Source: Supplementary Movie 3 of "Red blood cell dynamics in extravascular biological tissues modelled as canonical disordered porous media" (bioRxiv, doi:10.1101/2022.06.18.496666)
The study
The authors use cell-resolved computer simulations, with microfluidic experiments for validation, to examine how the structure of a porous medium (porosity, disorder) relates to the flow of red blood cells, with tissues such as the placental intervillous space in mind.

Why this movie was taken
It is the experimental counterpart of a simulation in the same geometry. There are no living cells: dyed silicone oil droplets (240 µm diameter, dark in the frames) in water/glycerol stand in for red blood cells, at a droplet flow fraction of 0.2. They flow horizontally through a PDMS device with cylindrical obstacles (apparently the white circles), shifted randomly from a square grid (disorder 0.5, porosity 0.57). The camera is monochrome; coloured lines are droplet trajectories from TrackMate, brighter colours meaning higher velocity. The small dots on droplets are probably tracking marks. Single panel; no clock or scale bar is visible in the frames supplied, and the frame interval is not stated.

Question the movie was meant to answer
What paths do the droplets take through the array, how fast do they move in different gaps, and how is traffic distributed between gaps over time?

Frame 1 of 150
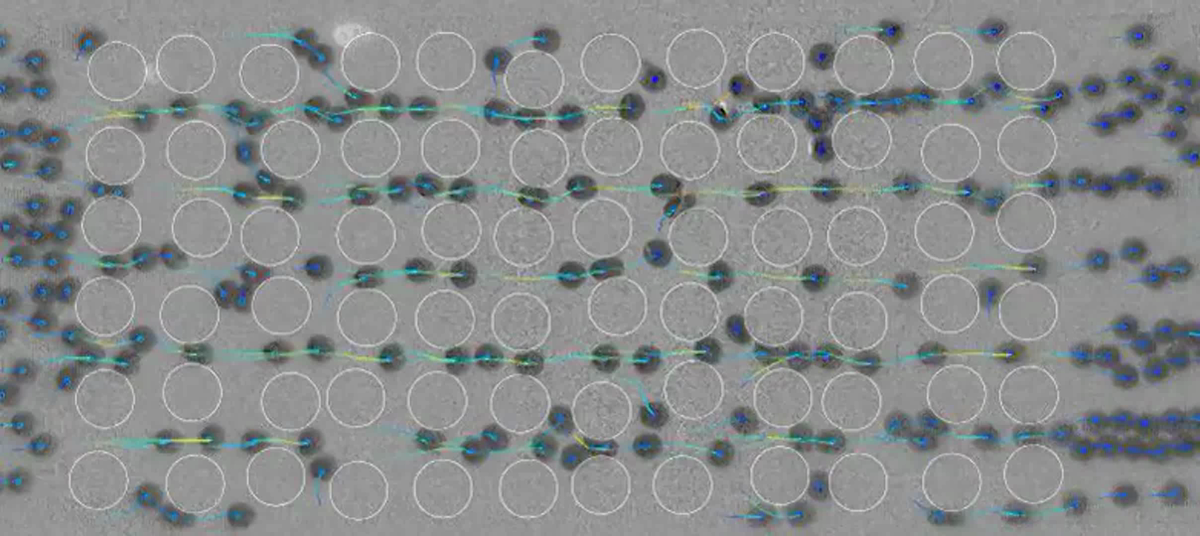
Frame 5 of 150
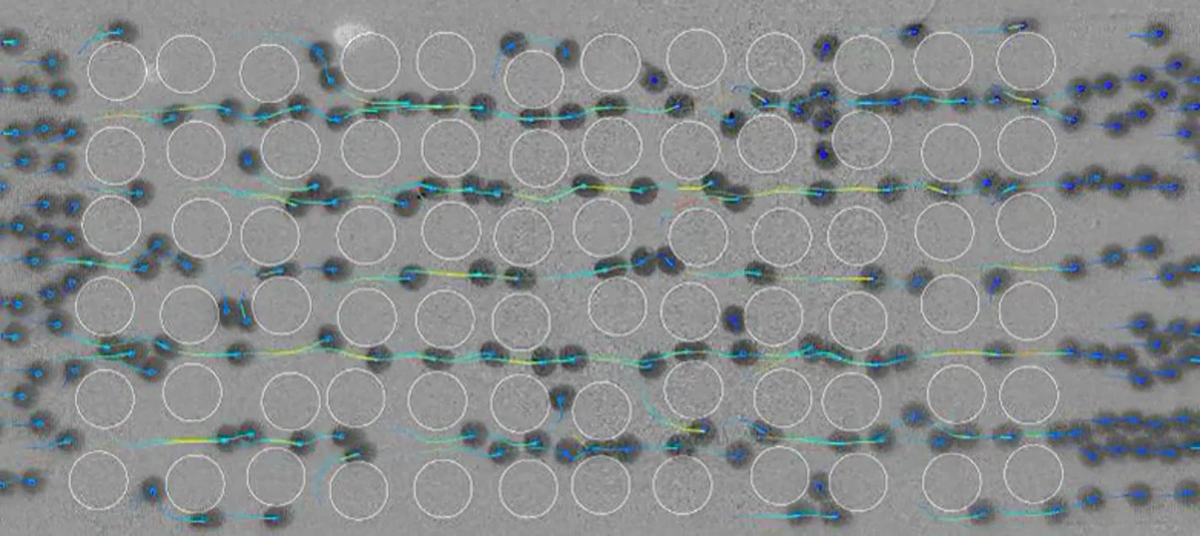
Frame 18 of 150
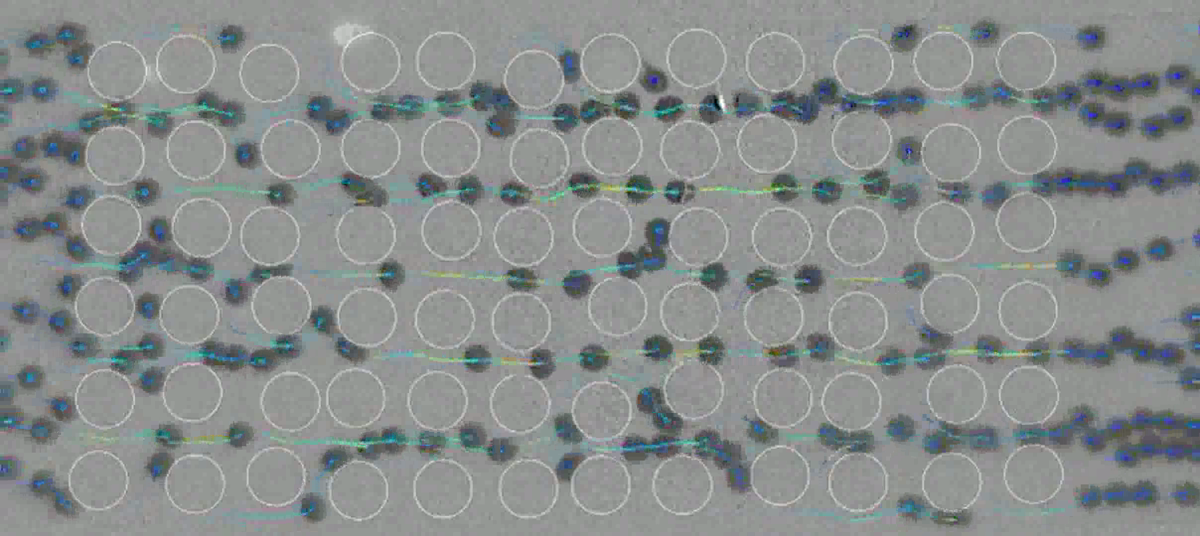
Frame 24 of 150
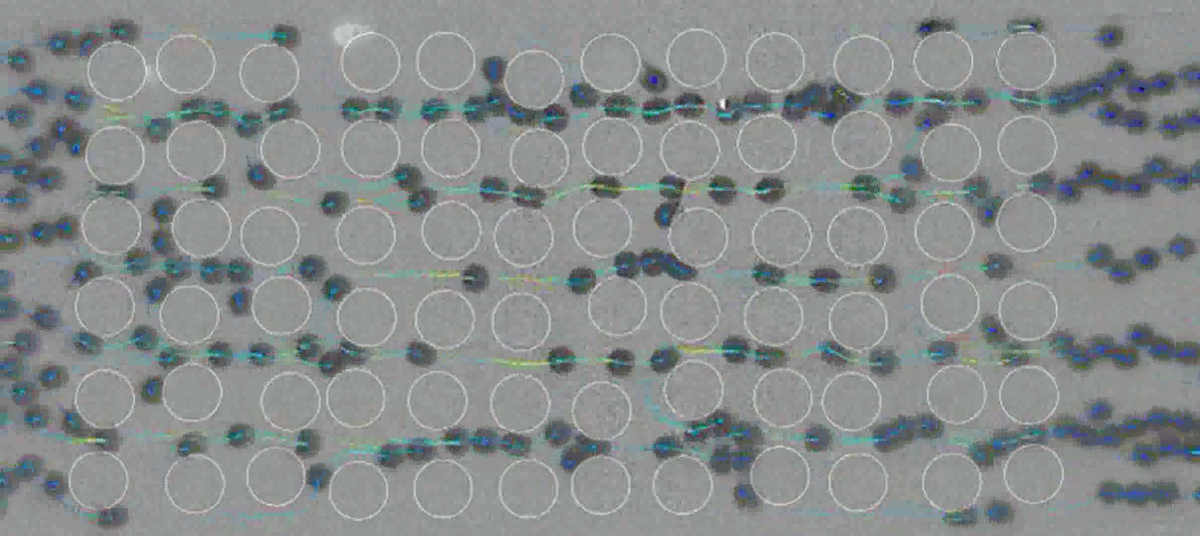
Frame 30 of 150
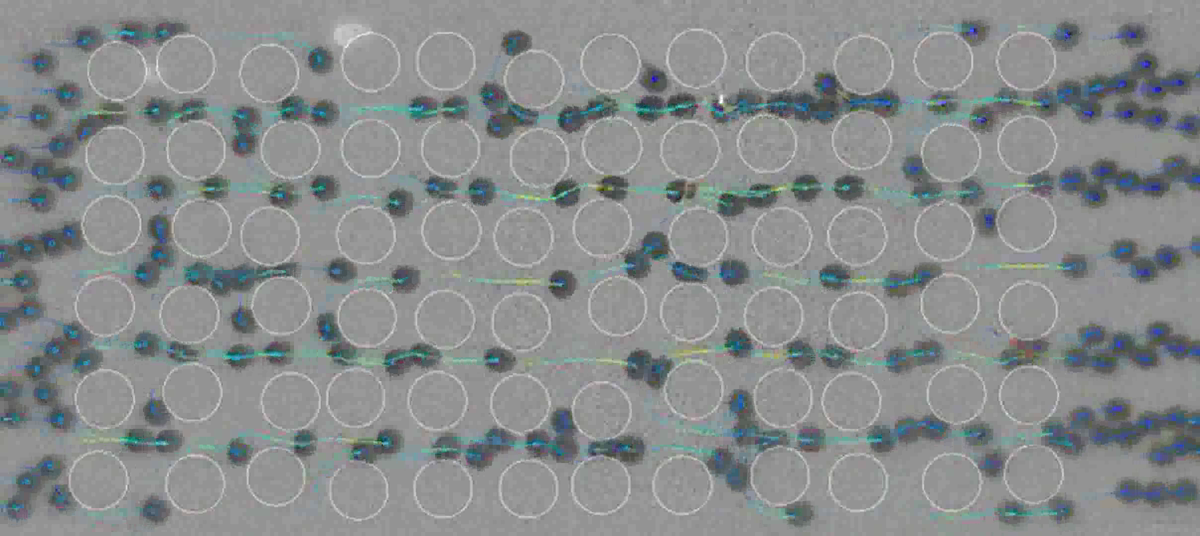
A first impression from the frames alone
Both edge streams appear to be interrupted and forced into lanes one and five. Seen: droplets run along the upper edge over the first three columns, then turn down toward lane one (frames 1, 52-60, 128). Lower-edge droplets reach about the same column and at times climb toward lane five (frames 120-144). In the sampled frames the edges are almost empty over the middle columns, except for the short detour over the low-set cylinder, and fill again further downstream from cross-gaps. Inference: cylinders set close to the wall narrow the edge passages, so lanes one and five carry their own traffic plus the edge traffic. That could explain why these two lanes are packed and slower, which the notes put down to crowding or gap width. A side-wall effect of this kind would not represent an unbounded tissue.

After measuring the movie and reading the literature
Tight wall gaps turn edge droplets inward
Droplets running along the two side walls of the device turn inward after the third pillar column, where the next pillars almost touch the walls; this adds traffic to the bottom lane but not, on balance, to the top lane, and it does not explain the slow stretch of the top lane.

Two things first. The decisive test, a particle simulation of this layout with periodic sides, could not be run here. And one test went against the claim: lane 1 does not end up carrying more.

What is seen is clear. In this one film, droplets follow both side walls to the third column and turn inward, the upper stream into lane 1, the lower into lane 5. None of about 7 upper droplets, and 1 of about 11 lower droplets, entered the wall gap at column 4; that one wedged there until the film ended. Nine tracks turned down and ten up after column 3, none the other way.

The cause is inferred. In the simulated layout, columns 4 and 5 leave 3-7 pixels to the wall against 10-11 in the ordered array. Simulated cells turn at the same place in both movies that share these positions. Those are one layout, not independent repeats. The ordered array shows no turn, but only one or two cells per gate. Clearance is not the whole rule: in the higher-porosity simulation, some gaps wider than 11 pixels stayed unused. In Movie 2 many turning cells had left the lanes just upstream, so part of that pattern is a local detour. A fluid-only network that ranks throats like the droplets (Spearman 0.91) still narrows fourfold when the walls are replaced by a periodic join. Walls therefore deepen a bottleneck that the random shifts also make.

The traffic claim splits. Lane 5 gains ten edge droplets, and its share rises from 17 to 21%. Lane 1 gains nine but has just lost nine to lane 2, and its share goes from 24.5 to 22.5%. Lanes 1 and 5 are the densest over columns 4-8, and lane 5 is the slowest, but lane 1 is no slower than lane 3. Lane 1's marked slow, crowded stretch is at columns 9-10, far downstream. Bursts of edge inflow predict crowding weakly in lane 1 and not in lane 5.

The paper plots the turn in Fig. 2B and 2C without discussing it in the parts I read. Fig. 2C also shows a thin track along the lower wall past columns 4-8, so the lower block leaks in the pooled record; this meets the reader's refuting condition for that edge, as a rare event. Side-wall disturbance of particle paths is known from lateral-displacement arrays (PMC11506467). What is left as new is a droplet budget for one geometry. I rate it an ordinary geometric effect, and the warning about unbounded tissue as plausible but untested.

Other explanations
1. Local disorder rather than the wall as such: not separable (about 0.35 as the main cause). With edges joined periodically, model edge flow still falls from about 25% to 6% at columns 4-5 and 10.1% and 9.0% still turn inward. Against: no particles in that model.
2. Ordinary lane exchange sets the load of lane 1 (about 0.7). For: 9 gained, 9 lost, share flat; lane 4 carries 21.2% with no edge beside it.
3. Device defect or stuck droplets cause the turn (about 0.05). Against: defect-free simulations show it, and it precedes the wedged droplet. A stuck droplet and a bright defect near lane 1, columns 7-9, may add to crowding at columns 9-10; untested.
4. Detection loss at the wall (<0.03). Against: tracker-free projection shows it and the same gates count droplets at neighbouring columns.
5. Inlet shape favours outer lanes: unlikely; in Movie 1 lanes 1 and 5 are generally less occupied than lanes 2-4.

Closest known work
PMC9560785 (opened): journal version of this study, by caption with the same trajectory comparison; no wall-clearance analysis in the passages read. New here: the counts per edge gate and the lane 1 / lane 5 budget.
PMC11506467 (opened by keyword): unmodified side walls in deterministic lateral displacement arrays disturb streamlines, and near-wall particles collide and stick; reshaped walls help. Same: wall-to-post gaps change nearby particle paths. Differs: cell-separation arrays, not merging edge streams in a disordered array.
PMC10385109 and PMC6941945 (not opened, abstracts): uneven RBC partitioning at network bifurcations; related principle only.

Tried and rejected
My earlier statements that edge inflow accounts for the excess in both lanes, and that upper clearances separate used from unused gaps at 8 px, were dropped: lane 1's share does not rise, and Movie 4 breaks the threshold. First alignment failed, second stopped with an error; a check worked (median residual 1.9 px). Wall clearances come from the simulated layout because experimental readings are uncertain by about 2 px. Tracking loses touching droplets, so edge claims rest on gates and projections. No full Stokes solve. Movie 5 circles were only partly segmented (66 of 72).

